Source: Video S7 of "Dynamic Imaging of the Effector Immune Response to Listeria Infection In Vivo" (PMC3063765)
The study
The authors use confocal intravital microscopy of the intact spleen, just under the capsule in the red pulp of living, anaesthetised mice, to film immune cells during infection with the bacterium Listeria monocytogenes (Lm).

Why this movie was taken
It is part of the description of Lm-specific CD8+ T cells. CB6/F1 mice received 0.5 million naive L9.6-EGFP CD8+ T cells (green; their receptor recognises the Lm p60 217–225 peptide) and one day later 2.5×10^4 Lm-RFP (red; TagRFP from the actA promoter, expressed once bacteria enter the cytosol). Red pulp tissue can also be autofluorescent. One field is shown at a time, with labels at right. The first frame is labelled 5 days post infection (p.i.), the last 7 days p.i.; the caption also mentions a field at least 200 µm from foci ("Distal to Lm-RFP"). The sequences are probably joined end to end, with the clock restarting. Images were typically taken every 30 s; the last clock reads 19 min 30 s. Scale bar 100 µm in the first frame, 200 µm in the last.

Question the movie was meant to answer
How do Lm-specific CD8+ T cells move at infection sites and away from them, and at the two days?

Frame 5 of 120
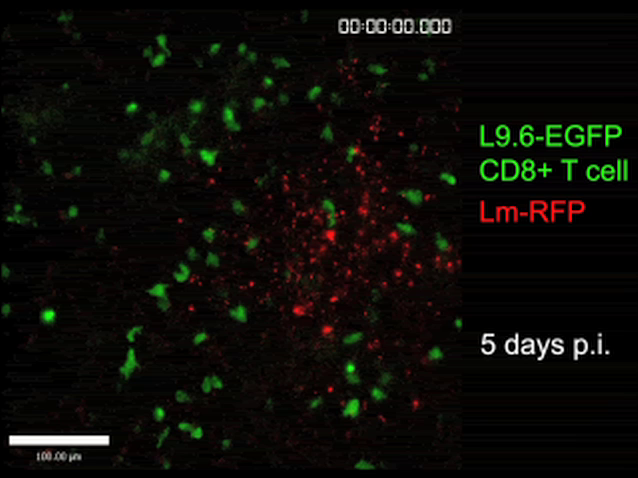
Five days into infection, Listeria-specific CD8+ T cells have gathered around a focus of infection in the splenic red pulp. Lm-RFP marks the focus as a cluster of puncta and larger bright bodies about 150 µm across. Because the actA promoter turns on in the cytosol, the signal reports bacteria that have entered host cells, though stable TagRFP could outlast living bacteria and some faint specks may be autofluorescence. The host cells are unlabelled here; the study's companion movies place Lm-RFP mainly in CD11c+ dendritic cells at 24 hours, with LysM+ myelomonocytic cells packed around the bacteria by 48 hours.

By this stage, naive L9.6 cells have normally been primed, divided and become effectors that kill infected cells and secrete IFN-γ. About seventy lie in this one field, which fits such expansion. They border the focus and are sparser in its core, with only a few touching Lm-RFP, perhaps because entry is restricted or because packed myeloid cells still fill the centre.

Many T cells are elongated, crescent-shaped or drawn into projections, as in crawling lymphocytes, while others are rounded, as arrested cells often are. Shape alone cannot show motion. The experiment asks whether antigen recognition slows these cells near bacteria, and whether that changes with distance and by day 7.

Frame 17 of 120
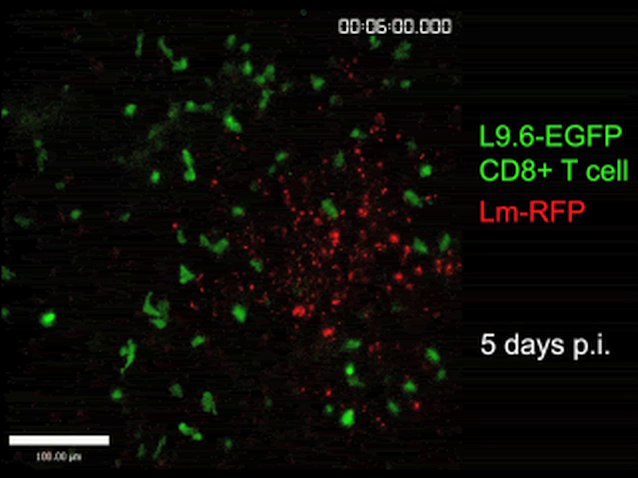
Around the focus, L9.6 T cells divide between confined and crawling: over six minutes, about half of those that can be followed end within 10 µm of where they began while changing shape, and about a quarter move more than 20 µm. The T cell beside a bright Lm-RFP body in the core reaches toward it, then shortens without leaving, and several rounded cells at the rim hardly shift. This fits TCR recognition of peptide–MHC giving a stop signal that holds the cell while its actin cortex stays active. The contact suggests antigen engagement, but without a calcium or killing readout, dense tissue or adhesion could also hold cells here.

Other cells crawl freely. One below and outside the focus travels roughly 45 µm away from it, about 7 µm/min, so the tissue permits movement. Cells above the focus also shift and regroup, and one at the upper edge leaves an Lm-RFP punctum it was touching, so contact with bacterial signal does not always hold a cell.

Lm-RFP bodies keep their arrangement, so their host cells are probably stationary. No obvious influx into the core occurs, nor visible bacterial clearance, which six minutes is probably too short to show.

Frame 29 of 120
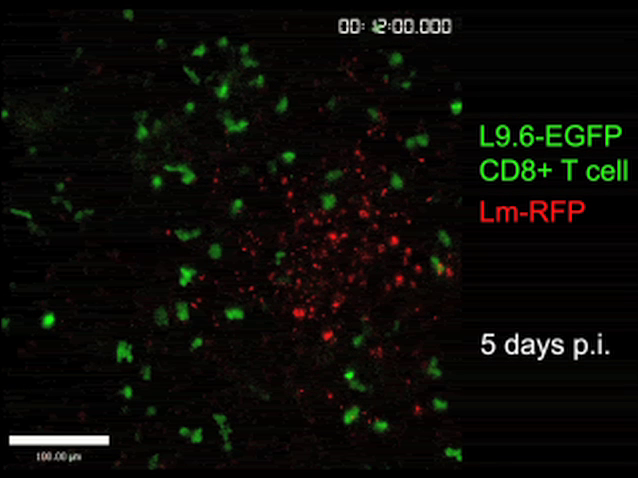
One T cell homes onto bacteria at the far margin of the focus while about six in ten followed cells stay within 10 µm of their start. The homing cell crawls about 20 µm, roughly 3 µm/min, touches a cluster of Lm-RFP bodies at about 8.5 min and then spreads over it. This is the clearest candidate here for an effector finding an infected cell, although overlap in one plane cannot prove a synapse.

Elsewhere the cytoskeleton works without much travel. At the margin, one cell rounds up, sends a long process away from the bacteria, then partly pulls it back, yet keeps its footing beside an almost motionless rounded cell. The core T cell still touches Lm-RFP, shifting less than its own length. Repeated extension without net travel suggests a cell tethered by adhesion, perhaps through TCR and LFA-1.

The focus is not sealed, which weakens the restricted-entry idea: a small T cell at its inner edge creeps about 23 µm inward. Below the focus, two T cells meet, overlap for about two minutes and part. One bright rounded cell well outside also stays put, so stopping does not require visible Lm-RFP. Lm-RFP bodies hold their pattern, with no visible clearance.

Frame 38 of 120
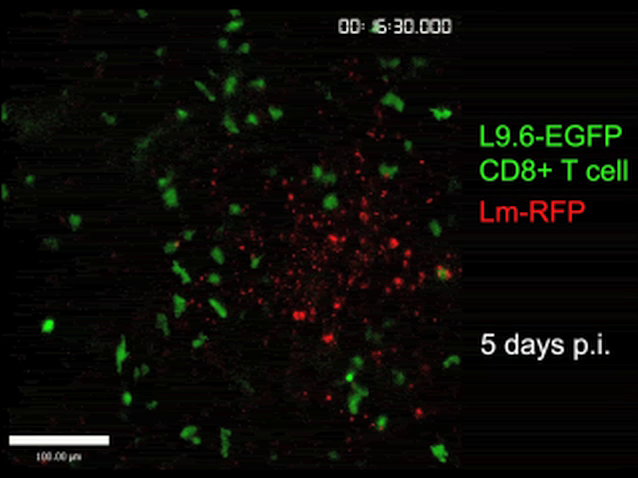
L9.6 T cells now meet Lm-RFP in different ways: one stays on it, another passes by. The cell that spread over the bright cluster at the far margin draws in its rear, becomes compact and remains over the bacteria to the end of the interval, about eight minutes after first touching them. This is what antigen-dependent arrest or the start of killing would look like, though neither is reported here.

At the left margin, a T cell slips out from beneath an irregular neighbour that stays put, brushes a small Lm-RFP body for about three minutes, then moves clear. Nearby, another T cell comes to overlap a single Lm-RFP punctum that shifts about 15 µm, so some bacteria may travel in a mobile host cell or be dragged along. One cell at the upper edge crosses about 33 µm, roughly 7 µm/min, then slows beside two T cells that barely shift; recognition, crowding or local chemokine could gather them.

The small cell that crept into the inner edge backs out about 24 µm, so its entry was a brief probe. Most Lm-RFP bodies keep their pattern, and no clearance is evident.

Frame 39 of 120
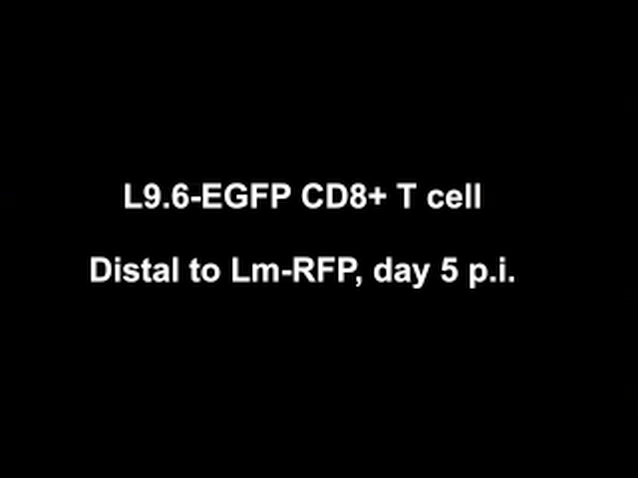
No T cell behaviour is visible here: a title card ends the infection-focus sequence and introduces L9.6 T cells far from Lm-RFP at the same stage, day 5. The disappearance of T cells and bacteria is therefore an edit, not clearance or emigration, and cells cannot be followed across it.

The coming field tests what holds the cells near the focus. If local p60 peptide on MHC class I, or focus-bound chemokine and adhesion, restrains them, effectors at least 200 µm away should crawl farther and pause less. If they are just as confined, a tissue-wide cause becomes more likely, such as spleen-wide inflammation, red pulp structure or the effector state itself. Faster movement would not by itself single out TCR signalling, because inflammation and crowding also differ with distance, and a field without Lm-RFP could still contain unlabelled antigen-presenting cells.

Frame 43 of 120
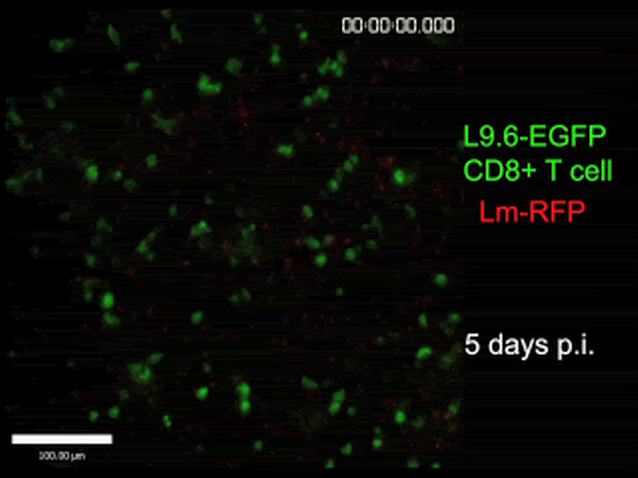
Away from the infection focus, L9.6 T cells are spread through the red pulp instead of massed around one site. Several dozen lie across a field about 450 µm wide, so effectors have populated the wider spleen by day 5, as expected once expanded cells circulate through this blood-filtering tissue. Only faint, scattered specks appear in the Lm-RFP channel, without the large bright bodies of the focus; they are probably mostly red pulp autofluorescence, though a few cytosolic bacteria cannot be excluded.

The spacing is not even. Some T cells sit in pairs or small clumps, and a few line up in a row, perhaps along a sinus or stromal strand, although neither is labelled. Clumps could be crossing paths, recent divisions or shared antigen-presenting cells.

Many cells look compact, but this is time zero of a new clock, so rounded shape cannot yet be read as arrest.

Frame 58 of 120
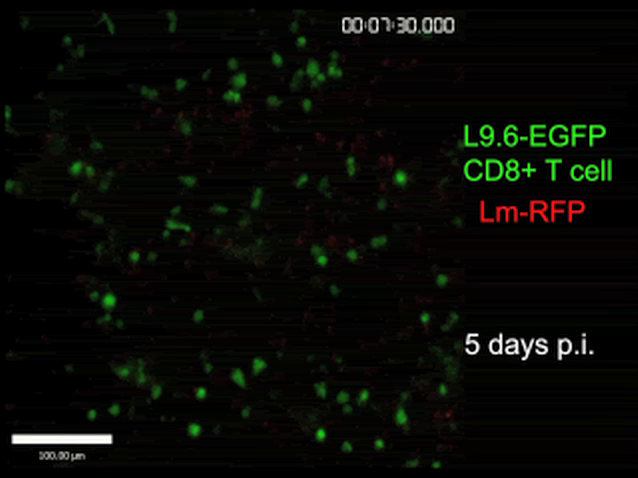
Far from the focus, L9.6 T cells are again a mixture of patrolling and stopped effectors, in proportions close to those near the focus: about half of the followed cells end within 10 µm of their start after seven and a half minutes, and about a third move more than 20 µm. One elongated cell in the upper-middle field crawls steadily for about 55 µm, roughly 7 µm/min, matching fast cells near the focus. Another stretches out as it shifts only about 23 µm. The row of cells disperses, so any strand beneath it offers at most passing guidance.

Several bright, rounded cells barely move. The tissue is therefore steady, and local crowding cannot easily explain every stop, since these cells are well spaced. They may be engaging unlabelled antigen-presenting cells, adhering to stroma, resting between bouts of crawling, or dying. The upper cluster persists while its members rearrange, suggesting a shared site that holds cells loosely.

Distance alone therefore does not clearly free the cells in this field. In infected liver, L9.6 cells recognised p60 antigen more than 400 µm from foci (PMC5958313), so antigen displayed away from visible bacteria could restrain these too, but spleen-wide inflammation would look the same.

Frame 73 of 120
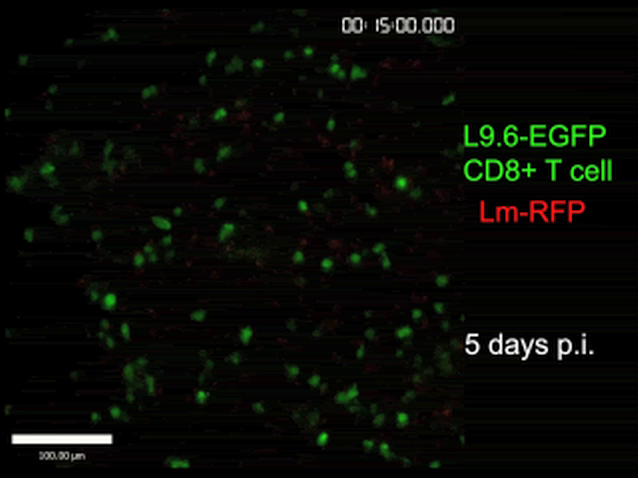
Some arrest far from the focus proves reversible: L9.6 T cells can switch between pausing and crawling rather than belonging only to fixed stopped or patrolling groups. One bright, compact cell near the bottom of the field hardly moves for about two and a half minutes, then travels roughly 18 µm in the next two and a half, about 7 µm/min, until it runs into another T cell. A mid-field cell also pauses and then crawls. Recovery argues against these cells dying; brief adhesion or antigen scanning that fails to trigger lasting TCR engagement would fit.

Neighbouring T cells take different headings, suggesting local search rather than shared attraction. The upper cluster briefly arranges its members in a loose ring, perhaps around an unlabelled cell, then thins as they spread out, so whatever held them did so weakly.

A few rounded cells still stay in place, including one at the left margin and one at the right. These may be true long contacts with antigen-presenting cells, or adhesion. Signal in the Lm-RFP channel remains faint and fixed, so nothing indicates a new focus here.

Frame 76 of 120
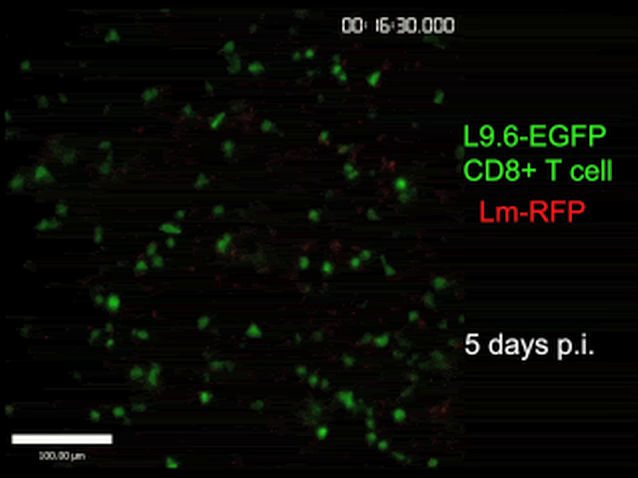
Crawling far from the focus runs in short bursts, so the roughly 7 µm/min reported earlier is an average that can hide pauses. One T cell near the upper edge moves about 16 µm in 90 s, close to 11 µm/min. A mid-field cell covers about 8 µm in its first 30 s, then almost stops. The bright rounded cell at the right hardly moves, so tissue drift cannot explain these steps. This stop-and-go pattern fits cycles of actin-driven protrusion and brief scanning.

Contacts between T cells are also short here. Two neighbours to the right of centre draw apart, joined for a time by a thin arch. One then comes up against a cell that scarcely shifts, while the other keeps a narrow process pointing back toward its former partner, probably a uropod or membrane tether still letting go. Another cell below centre reshapes from elongated to triangular while advancing only about 9 µm, as if probing or changing direction.

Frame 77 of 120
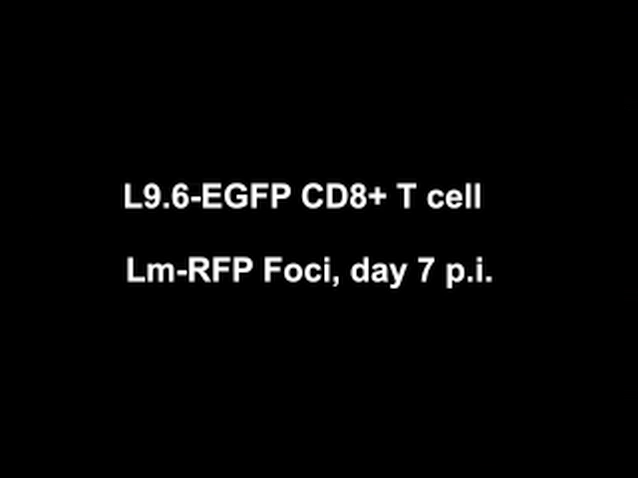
No T cell behaviour is visible here: a title card closes the day 5 distal sequence and moves to Lm-RFP foci at day 7. Two days are skipped, and the next field is presumably a different site, perhaps a different mouse, so neither cells nor bacterial load can be followed across the cut.

The day 7 focus tests whether confinement lasts as infection matures. In other work on sublethal Listeria infection, bacteria are largely controlled by about this time while CD8+ effectors approach their peak. If p60 peptide on MHC class I holds L9.6 cells at foci, falling antigen should let them crawl more, as many did far from the focus at day 5. Continued confinement would instead suggest lingering antigen, adhesion or crowding within the lesion. Remaining Lm-RFP would not settle this alone, since stable TagRFP can persist in dead bacteria, and T cells themselves may change responsiveness between the two days.

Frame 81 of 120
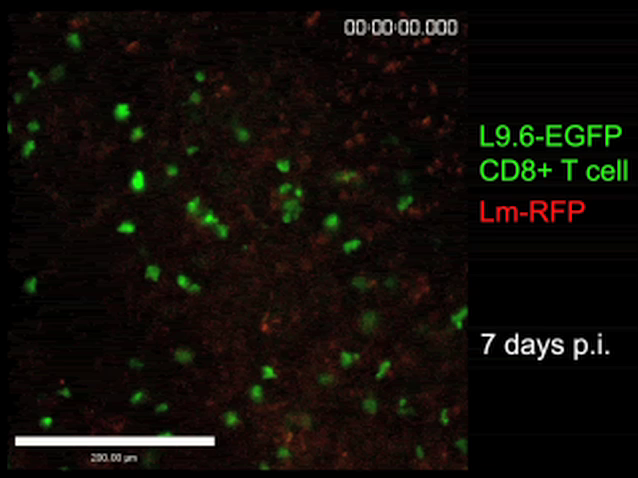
By day 7, L9.6 T cells are spread through the red pulp instead of ringing a compact site, although the title card calls this a focus. About fifty lie in a field roughly 460 µm wide, so effectors remain plentiful. The Lm-RFP channel shows only dim specks, densest toward the upper right, and a small branched body near the centre that no T cell touches. This fits bacterial control and loss of the antigen that may have held cells together, but different sites, imaging settings and autofluorescence prevent a direct comparison of load.

Some T cells still touch: three form a chain, two a pair. Near the upper middle, small cells border a dimmer, lobed EGFP body, which could be overlapping T cells, a fragmenting T cell or a phagocyte holding T cell debris. One T cell's signal overlaps that of the Lm-RFP channel, a possible encounter with an infected or autofluorescent cell. The clock has restarted, so whether these cells crawl freely is not yet visible.

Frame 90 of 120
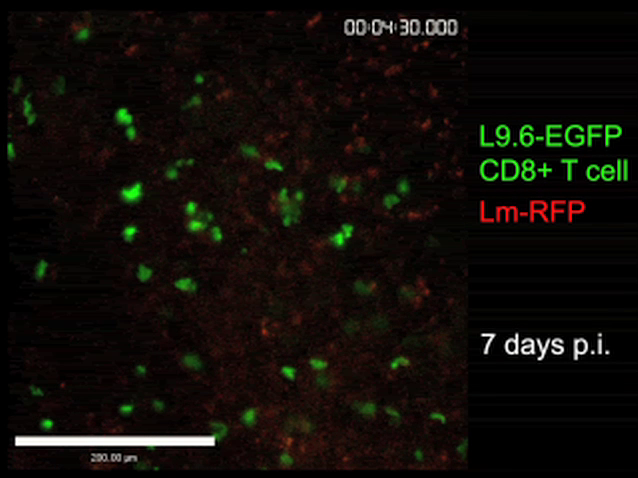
At day 7 the L9.6 T cells are dispersed but not free: over four and a half minutes, about two thirds of those followed end within 10 µm of their start, and hardly any exceed 20 µm. Loose spacing therefore does not mean restraint has gone. The few travellers include two cells in the lower field and one at the left that cover about 18 to 26 µm, roughly 4 to 6 µm/min, in different directions, which suggests local search rather than a common pull.

Right of the lobed EGFP body, two T cells meet within about two minutes, then stay together for the rest of the interval while changing arrangement. The three-cell chain also remains in place but reshapes into a more compact group, and the pair below it draws into one overlapping outline. Shared antigen-presenting cells or homotypic adhesion could hold these groups.

The lobed body and its bordering cells hardly shift, making a chance overlap of passing T cells less likely, though a phagocyte remains a guess. The branched Lm-RFP body stays put and attracts no T cell, so bacterial signal alone does not predict where T cells stop.

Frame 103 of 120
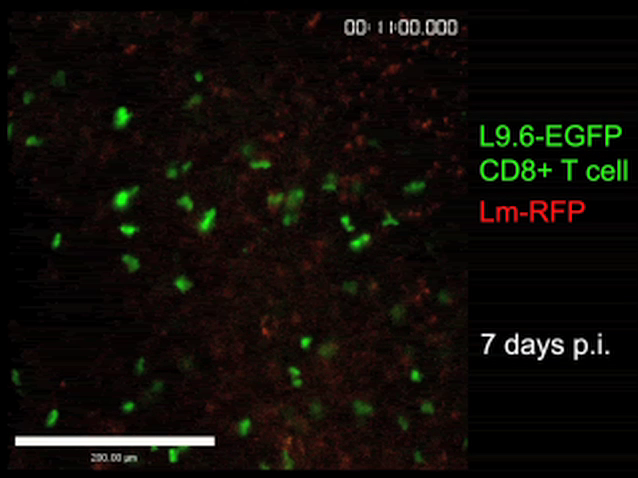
Contacts between day 7 L9.6 T cells, and with bacterial signal, last only minutes. Near the right margin, one T cell crawls onto a cluster in the Lm-RFP channel, overlaps it from about 5.5 to 8.5 min, and leaves on the other side without stopping. If the cluster holds infected cells, meeting it did not arrest this cell; it could also be autofluorescent, or carry TagRFP but little antigen.

The two cells that met right of the lobed EGFP body part between 6.5 and 8 min and end about 23 µm apart, and a neighbouring pair also separates. Two cells in the lower field touch at 6 min and are apart by 8 min. From the three-cell group, the upper cell draws away while the other two overlap or one leaves the focal plane. Such brief meetings suit scanning or weak adhesion better than sustained TCR-driven arrest.

One T cell at the left crawls steadily for about 34 µm, near 5 µm/min, while several bright cells nearby reshape without travelling. The lobed body holds its site, but one part separates slightly and overlaps Lm-RFP-channel signal, weakening the idea of a single fixed phagocyte. The branched Lm-RFP body persists without recruiting T cells.

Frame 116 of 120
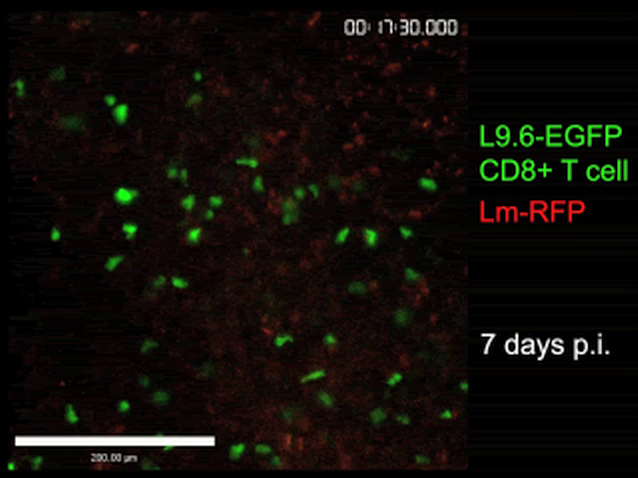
At day 7 the L9.6 T cells keep searching in a stop-and-go way, revisiting both one another and bacterial signal without attaching. The T cell that had crossed the Lm-RFP-channel cluster at the right margin turns back, overlaps it again for about two minutes from 15 min, and leaves. The two cells right of the lobed EGFP body, probably the pair that parted earlier, meet again by 13 min and are apart by 15.5 min, ending about 28 µm from each other. Re-encounter without lasting attachment favours scanning of a shared neighbourhood over stable TCR-driven arrest. In the lower right, one cell hardly moves for three minutes, then crawls about 20 µm in 3.5 min, near 6 µm/min, so its pause was reversible.

A T cell creeps about 23 µm toward the branched Lm-RFP body, extending processes, and closes to within about 7 µm without visible contact. It may be drawn to the body, though one slow approach could be chance.

Two bright cells at the left still change shape in place, so local restraint persists. A nearby elongated EGFP outline resolves into separate cells, more likely overlapping neighbours parting than division.

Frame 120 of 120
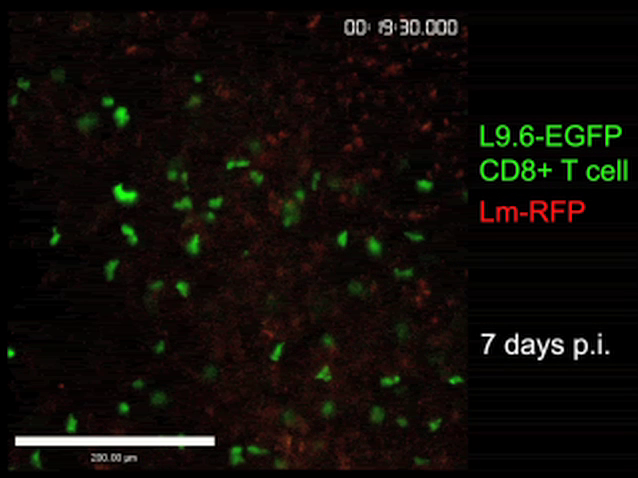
The day 7 L9.6 T cells keep crawling in short bouts, without settling on bacterial signal. The cell that had approached the branched Lm-RFP body pivots and moves about 13 µm in two minutes, staying about 7 to 9 µm away, so the approach looks more like chance passage than attraction. The body itself draws out from about 10 to 14 µm, which suggests that its host cell or bacteria are rearranging. Another elongated T cell nearby draws in its rear and becomes compact and triangular, shifting about 11 µm, as expected when actomyosin contraction brings up the back of a crawling cell. The two cells right of the lobed body stay apart.

Restraint has not vanished: at the left, a bright cell bends into a crescent without travelling, and the lobed body holds its site.

Together, the sequences show confined and crawling cells side by side each time. The day 7 cells are not freer: they go about 7 µm net in four minutes, against 9 to 10 µm in either day 5 field, and their fastest members are slower. What does differ is contact, since one day 5 T cell stayed on Lm-RFP while the day 7 cells that met such signal moved on. Antigen load could explain that, but so could chance, inflammation or T cell state.

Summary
L9.6 CD8+ T cells search the red pulp by crawling and pausing. In other work, antigen on dendritic cells arrests Listeria-specific memory CD8+ T cells in red pulp clusters, where they deliver IFN-γ and chemokines (PMC8442869); killing and secretion are not visible here. At day 5 (frames 5–38, about 16.5 min), about seventy effectors border a stationary Lm-RFP focus. In any six minutes, just over half of the cells followed stay within 10 µm of their start, while others crawl at up to 7 µm/min. One cell crawls onto a bright Lm-RFP cluster and stays on it for about eight minutes, to the end of the sequence.

Far from the focus at day 5 (frames 43–76, about 16.5 min), the mixture is much the same, with a faster minority whose bursts approach 11 µm/min; some paused cells restart. At day 7 (frames 81–120, 19.5 min), about fifty T cells are dispersed among dim Lm-RFP-channel signal. Contacts last minutes, including two passes by one cell over the same cluster. These cells travel least. No clearance occurs within a sequence.

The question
The movie answers this partly. All three fields mix confined and crawling cells. Median net displacement over four minutes is about 9 µm at the day 5 focus, 10 µm away from it and 7 µm at day 7, with mean speeds of about 3.8, 4.2 and 3.2 µm/min. The fastest tenth of cells differ more, at about 20, 25 and 14 µm. Distance therefore adds a faster minority rather than freeing most cells, and day 7 shows no release. In a companion movie of transferred, in vitro activated L9.6 cells at 72 hours, the contrast is far larger, about 25 µm in four minutes away from foci against 3 µm at them.

The comparison rests on one field per condition, in two dimensions, with crowded cells that cannot all be followed. There is no distal day 7 field, and the weak day 7 Lm-RFP signal leaves the focus poorly defined. The cause of arrest is not shown.

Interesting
1. Day 5 T cells are about a quarter as dense in the focus core as around it, and one entering cell backs out (frames 5–38). Packed myeloid cells, early arrest at the rim or T cell death inside could explain this. In liver, L9.6 cells likewise were never seen in the bacteria-filled centre of foci (PMC5958313). The pattern is fairly clear in this plane; its cause is uncertain. Three-dimensional imaging with myeloid and death markers would help.

2. A dim, lobed EGFP body holds its site throughout day 7 while neighbouring T cells come and go (frames 81–120). It could be a phagocyte with T cell debris, a dying T cell or a tight cluster. My confidence in its persistence is high, in its identity low. Macrophage labelling and a caspase reporter could distinguish these.

3. Encounters with Lm-RFP end differently: one day 5 cell stays on a cluster (frames 22–38), another leaves a punctum after about three minutes (frames 30–37), and a day 7 cell crosses a cluster twice without stopping (frames 92–98, 111–115). Displayed peptide, bacterial viability, autofluorescence or chance could explain this. The events are clear, the reasons are not. Calcium or Nur77 reporters and p60-deficient bacteria could separate these.

